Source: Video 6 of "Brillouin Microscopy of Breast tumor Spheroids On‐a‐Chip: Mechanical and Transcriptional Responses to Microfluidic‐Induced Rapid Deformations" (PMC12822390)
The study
The authors push spheroids of human MCF10.DCIS.com breast tumor cells through narrow microfluidic channels and examine their shape, mechanics, gene expression and invasion.

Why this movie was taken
It follows one spheroid held in a downstream trap of the recovery device after one cycle, that is, one passage through eight constrictions (each 40 µm wide, 190 µm high, 300 µm long) at 3 ml/h. The flow is stopped once spheroids are captured. Cells express GFP-H2B (green), which labels nuclei; cell outlines, trap and channel walls are not labelled. Single panel; Video S5 shows the same spheroid in brightfield. The printed clock runs from 4.2 to 142.8 s, with frames about 4.2 s apart (calculated from the clock and frame count). Its zero point is not stated. Scale bar 100 µm.

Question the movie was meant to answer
What, if anything, happens to the shape of the spheroid over time while it sits in the trap after passing through the constrictions?

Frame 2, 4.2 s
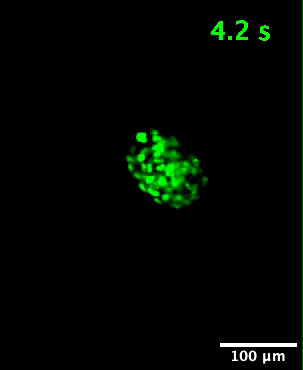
This spheroid is a cohesive ball of human breast tumor cells that has just been forced through eight gaps less than half its present width and caught in a trap. GFP-H2B is built into chromatin, so each bright body is a nucleus; cytoplasm, junctions and matrix are dark. At 0.0 s no spheroid is visible, and the brightfield companion (Video S5) shows the trap empty, so it arrived during the 4.2 s before this frame.

In such aggregates, cadherin adhesions join neighbours and actomyosin tension tends to round the surface. Under brief squeezing, cytoskeleton and nuclei store elastic strain, while cell rearrangement and fluid movement dissipate it. In another microfluidic device, spheroid tongues sprang back mainly elastically, over up to tens of seconds (PMC10045894); cells exchanging neighbours usually takes longer. The movie asks whether any leftover deformation relaxes over about two minutes.

The nuclei form one compact, elongated mass, roughly 119 by 82 µm, so the cells have held together and already recovered from a 40 µm-wide strand. Brightfield places the opposite flanks against two trap posts, with one end entering a gap of about 50–55 µm. The notch in one flank lies against a post tip, so trap contact probably helps shape it. The bright nucleus set apart at the free end lies inside a smooth bulge of the cell mass. The elongation may therefore combine strain left from the constrictions with pressing into the trap by the flow that delivered the spheroid.

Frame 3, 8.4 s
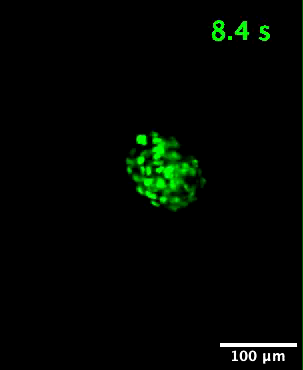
The spheroid is rounding up within seconds, as expected if the cell aggregate is releasing stored strain. Nuclei along the long axis come about 3% closer together, while nuclei across the short axis separate by about 4–5%. The nuclei move 2–5 µm in all, in a pattern that fits one smooth deformation on top of a small shift of the whole mass.

The same nuclei keep the same neighbours, so the cells seem to be changing shape together rather than trading places. The end entering the trap gap stays put along the long axis while the outlying end moves about 2 µm toward it. The free flank moves outward about 4 µm, and the flank by the notched post also backs away, by about 1.5 µm. The aggregate thus appears to widen while braced against the post.

Elastic recoil of cytoskeleton and nuclei, slowed by viscous resistance and fluid moving between cells, is the likely driver; active actomyosin tension could contribute. The strain may come from the constrictions, from being pressed into the trap, or both, since a spheroid held by flow would also spring back as that flow stops. Tilting alone could shorten the long axis but would not readily widen the short one. The flank notch persists.

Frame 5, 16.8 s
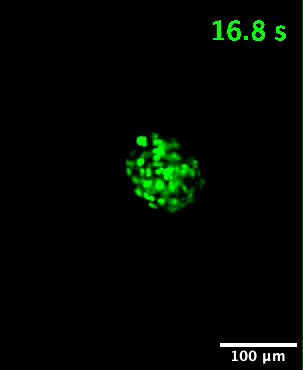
The spheroid keeps rounding, but more slowly, as expected of a viscoelastic cell aggregate running down its stored strain. Over these 8.4 s, nuclei along the long axis come about 2% closer and nuclei across the short axis move about 3% apart. That is less than the change in the previous 4.2 s, so the rate has fallen to about a third, and most of it comes in the first half of this interval.

Nuclei along the free flank, opposite the notch, move outward most, by about 2.7 µm, while the end entering the gap stays in place. The nuclei keep their neighbours, so cell shape change still explains the widening better than rearrangement. The slowing probably reflects falling elastic stress against drag from the cytoskeleton, adhesions and fluid between cells. A sudden trap push now seems less likely, but fading flow that had pressed the spheroid into the trap would slow similarly. The notch barely changes while it remains against the post.

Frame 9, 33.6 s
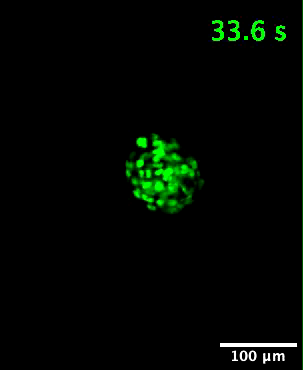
The spheroid is still rounding, but much more slowly, so the cell aggregate has probably released most of the strain it can shed quickly. Over these 16.8 s, nuclei across the short axis separate by about 2% and nuclei along the long axis come about 1.5% closer, most of it early on, compared with 3% and 2% in half that time before. The whole mass also drifts by a micrometre or two, away from the notched post and toward its free side.

This decay fits viscoelastic relaxation over roughly ten to twenty seconds. Fading flow could still contribute, and so could the cells pushing back on the trap wall, as suggested for spheroids relaxing in another microfluidic device (PMC10045894). Neighbouring nuclei keep their order, so cell rearrangement is not evident, and the end inside the gap neither dims overall nor advances. The notch outlasts the fast phase, as expected if the post still presses there, although original shape or strain that needs slower rearrangement is not excluded.

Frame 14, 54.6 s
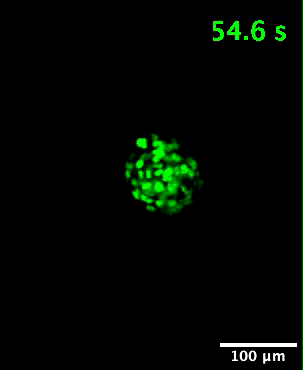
The spheroid now changes only slowly, so the fast part of its recovery is over and a slow creep remains. Over these 21 s, nuclei on opposite sides of the short axis separate by about 1%, and those along the long axis come just under 1% closer, while the whole mass drifts about a micrometre. These changes are small, but they continue the earlier direction.

The nuclei keep their neighbours and the uneven nuclear outline persists, so there is no sign that cells are rearranging to smooth it. The aggregate is probably nearing a balance in which cortical tension, cell–cell adhesion and the resistance of packed cells and nuclei roughly cancel. The trap contributes to this balance: brightfield of the same moment shows posts touching opposite flanks, so the spheroid is not relaxing freely. A plateau would not prove full recovery, because the shape before the constrictions is not shown and slower remodelling could continue for minutes to hours.

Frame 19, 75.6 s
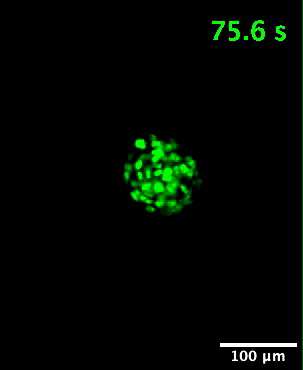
The spheroid is now moving more as a single body than changing shape, which suggests its relaxation is nearly spent. A last trace of slow creep remains: the short axis widens and the long axis shortens by only about 0.5% each. The nuclei along the post-side flank shift about 1.5 µm toward the outlying end while those on the free flank hardly move. The whole aggregate thus turns in plane by about 1.5 degrees while drifting about a micrometre, the reverse of a slight turn during the early rounding.

Neighbouring nuclei keep their order, so adhesions are probably holding the cells together as they turn. Weak residual flow, or slow rolling against the two posts, is a likelier cause than cell crawling, because the motion is shared by the whole spheroid. The trap therefore touches the spheroid without locking it in place, so the steady shape probably owes more to the aggregate's own mechanics. The notch and uneven nuclear outline persist, with no sign of smoothing by cell rearrangement.

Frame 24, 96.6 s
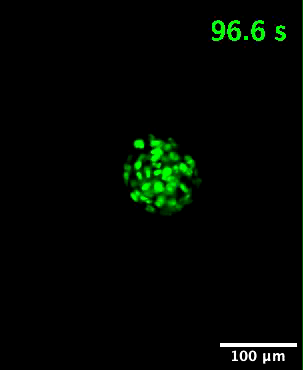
The spheroid keeps its shape over these 21 s, so the cell aggregate now behaves almost like a solid body. Nuclei across the long and short axes hold their spacing to within about 0.5%, giving no clear evidence of further creep. The end carrying the bright outlying nucleus shifts sideways by about 1 µm and the end at the gap shifts about half a micrometre the other way, which fits a further turn of about one degree in the same direction, plus slight drift. Weak residual flow or slow rolling against the trap posts probably causes this, since the motion is shared across the mass.

Small brightness changes among the central nuclei probably come from slight tilt or focus, because their neighbours stay in the same order. The notch and outlying nucleus also persist about a minute after the fast rounding ended. The notch still lies by the post tip, so trap contact probably contributes, although original shape or adhesions between packed cells may help keep it. The outlying nucleus sits inside a smooth bulge of the cell mass in brightfield, so it is not a cell coming loose.

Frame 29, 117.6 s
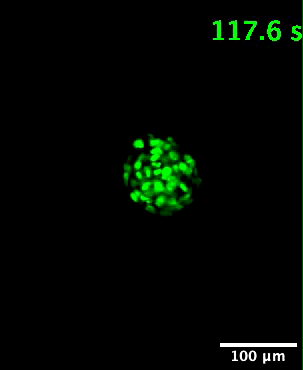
The spheroid did not visibly change shape over these 21 s, so the cell aggregate is mechanically settled on this timescale. Nuclei across both axes keep their spacing to within about 0.5%, and the bright outlying nucleus shifts by only about half a micrometre. The slow turn continues in the same direction but at about half its former rate, roughly 0.7 degrees, as expected if weak residual flow or rolling against the trap posts is dying away.

The nuclear mass now measures roughly 110 by 96 µm along its original long and short axes. Its length is about 1.15 times its width, down from about 1.45 at the start, so it is much closer to round but still slightly elongated and uneven. The cells have therefore regained a more rounded form without visible wholesale exchange of neighbours, and none has left the aggregate. Adhesion and cortical tension probably hold this shape against the resistance of packed cells, with the two trap posts bracing it. Any remaining strain would have to relax much more slowly, through junction remodelling and cell rearrangement, which this movie is too short to test.

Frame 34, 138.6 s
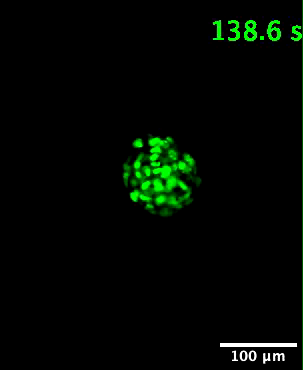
The spheroid again did not measurably change shape. Over these 21 s, nuclei on opposite sides of both axes keep their spacing to within about 1%, and the mass drifts by about a micrometre. The cell aggregate has therefore held a steady form for about a minute, which supports a short recovery phase that was largely over by roughly 30 s on the clock, followed by slow creep and then mechanical rest. The aggregate is not motionless: it turns by a further 0.7 degrees or so.

Nuclei in the column near the outlying nucleus look more distinct, and the gap beside one elongated flank nucleus looks clearer. Their order is unchanged while the spacing across the whole mass stays constant, so a slight roll that brings different depths into focus explains this better than cells moving apart. The cells have thus rounded up mainly by deforming together, probably through elastic recoil against viscous drag, while adhesions kept neighbours in place. The uneven outline and outlying nucleus remain, so whether recovery is complete is still unknown without the shape before the constrictions.

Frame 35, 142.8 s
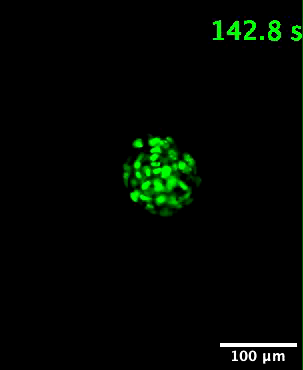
The spheroid did not visibly change in these last 4.2 s. Nuclei keep their spacing and neighbours to within about 0.1–0.2%, whereas an equally short interval at the start brought a 4–5% widening of the short axis. The cell aggregate has therefore settled into a stable, more rounded form, still slightly elongated, and any deformation still under way is too slow to detect here. Only a turn of about 0.2 degrees can be made out.

Over the whole movie, the cells rounded up together mostly within the first 30 s of the clock, crept slightly further until about 75 s, then held their shape. That time course fits a cohesive viscoelastic tissue in which strained cytoskeleton and nuclei recoil against internal drag while adhesions keep neighbours together. Flow that delivered the spheroid, and the posts it rests on, probably shaped part of it. The remaining unevenness may be trap contact, original shape or slowly relaxing strain. Nuclear positions alone cannot show whether the cells' stiffness or junctions were altered.

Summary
The spheroid is a cohesive aggregate of breast tumor cells, followed through GFP-H2B in its nuclei after eight constrictions. The trap is empty at 0.0 s; by 4.2 s the spheroid is in place and already compact, roughly 119 by 82 µm across the nuclei. It then rounds up. The short axis widens by about 4–5% by 8.4 s, another 3% by 16.8 s and 2% by 33.6 s, while the long axis shortens less (3, 2 and 1.5%). A creep of about 1% or less per 21 s follows until about 75 s. After that the spheroid keeps its shape, roughly 110 by 96 µm, while the whole body turns slowly, by about 4 degrees between 54.6 and 142.8 s.

Identifiable nuclei keep their neighbours throughout, so the cells probably deform together rather than rearrange. Elastic recoil of cytoskeleton and nuclei, slowed by internal friction and fluid movement, fits this time course. Adhesions and cortical tension probably maintain the final form. These forces are inferred, not imaged.

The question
The spheroid goes from clearly elongated (length about 1.45 times width) to only slightly elongated (about 1.15), mostly between 4.2 and 33.6 s, then keeps its shape from about 75 s to 142.8 s. The 4.2, 8.4, 16.8 and 33.6 s frames show the rounding; those from 75.6 s onward show the plateau. Video S5, brightfield of the same spheroid, shows the same course.

The movie answers clearly that shape changes modestly and then stabilises, but only partly what this means. Video S5 shows two trap posts against opposite flanks and one end entering a gap of about 50–55 µm. That end stays fixed along the long axis while the free flank bulges away, so release from flow that pressed the spheroid into the trap could contribute alongside strain left from the constrictions. In Video S4, a spheroid resting on a trap arm, outside the gap, also becomes visibly rounder within seconds while other spheroids are still arriving, so wedging is not needed for rounding. The shape before constriction is not shown, one optical view misses the spheroid's height, and there is no unsqueezed control in a trap. Full recovery cannot be judged.

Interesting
First, the short axis widens by roughly 10–12% while the long axis shortens by about 4–8%, so the area in view grows by several percent. The spheroid may be losing height after being squeezed sideways in tall channels, or taking fluid back in. Confidence is low to moderate, because tilt could mimic it. Fast light-sheet volumes would separate height loss from swelling.

Second, rounding is fastest at the start and decays over roughly 10–20 s without wholesale neighbour exchange; a fast part of a few seconds plus a slower part of about 20–30 s fits better than one rate. In another microfluidic device, aspirated spheroids, including MCF10A, retracted mainly elastically, over up to tens of seconds (PMC10045894). Solid ovarian cancer spheroids recovered slowly and incompletely after a constriction (PMC11949850), so the cell type and architecture matter. I am fairly confident about the timing, less about the mechanism. Comparing spheroid sizes would test fluid drainage, which should slow with size, and blebbistatin would test myosin's role.

Third, the flank notch and the bright outlying nucleus outlast the rounding. The notch lies against a trap post, so contact probably helps maintain it. The outlying nucleus sits inside a smooth bulge of the cell mass, so it looks like part of the original architecture rather than a loosened cell, though this is less certain. Freeing the spheroid from the trap, and imaging it before and after passage with membrane and E-cadherin labels, would test both.

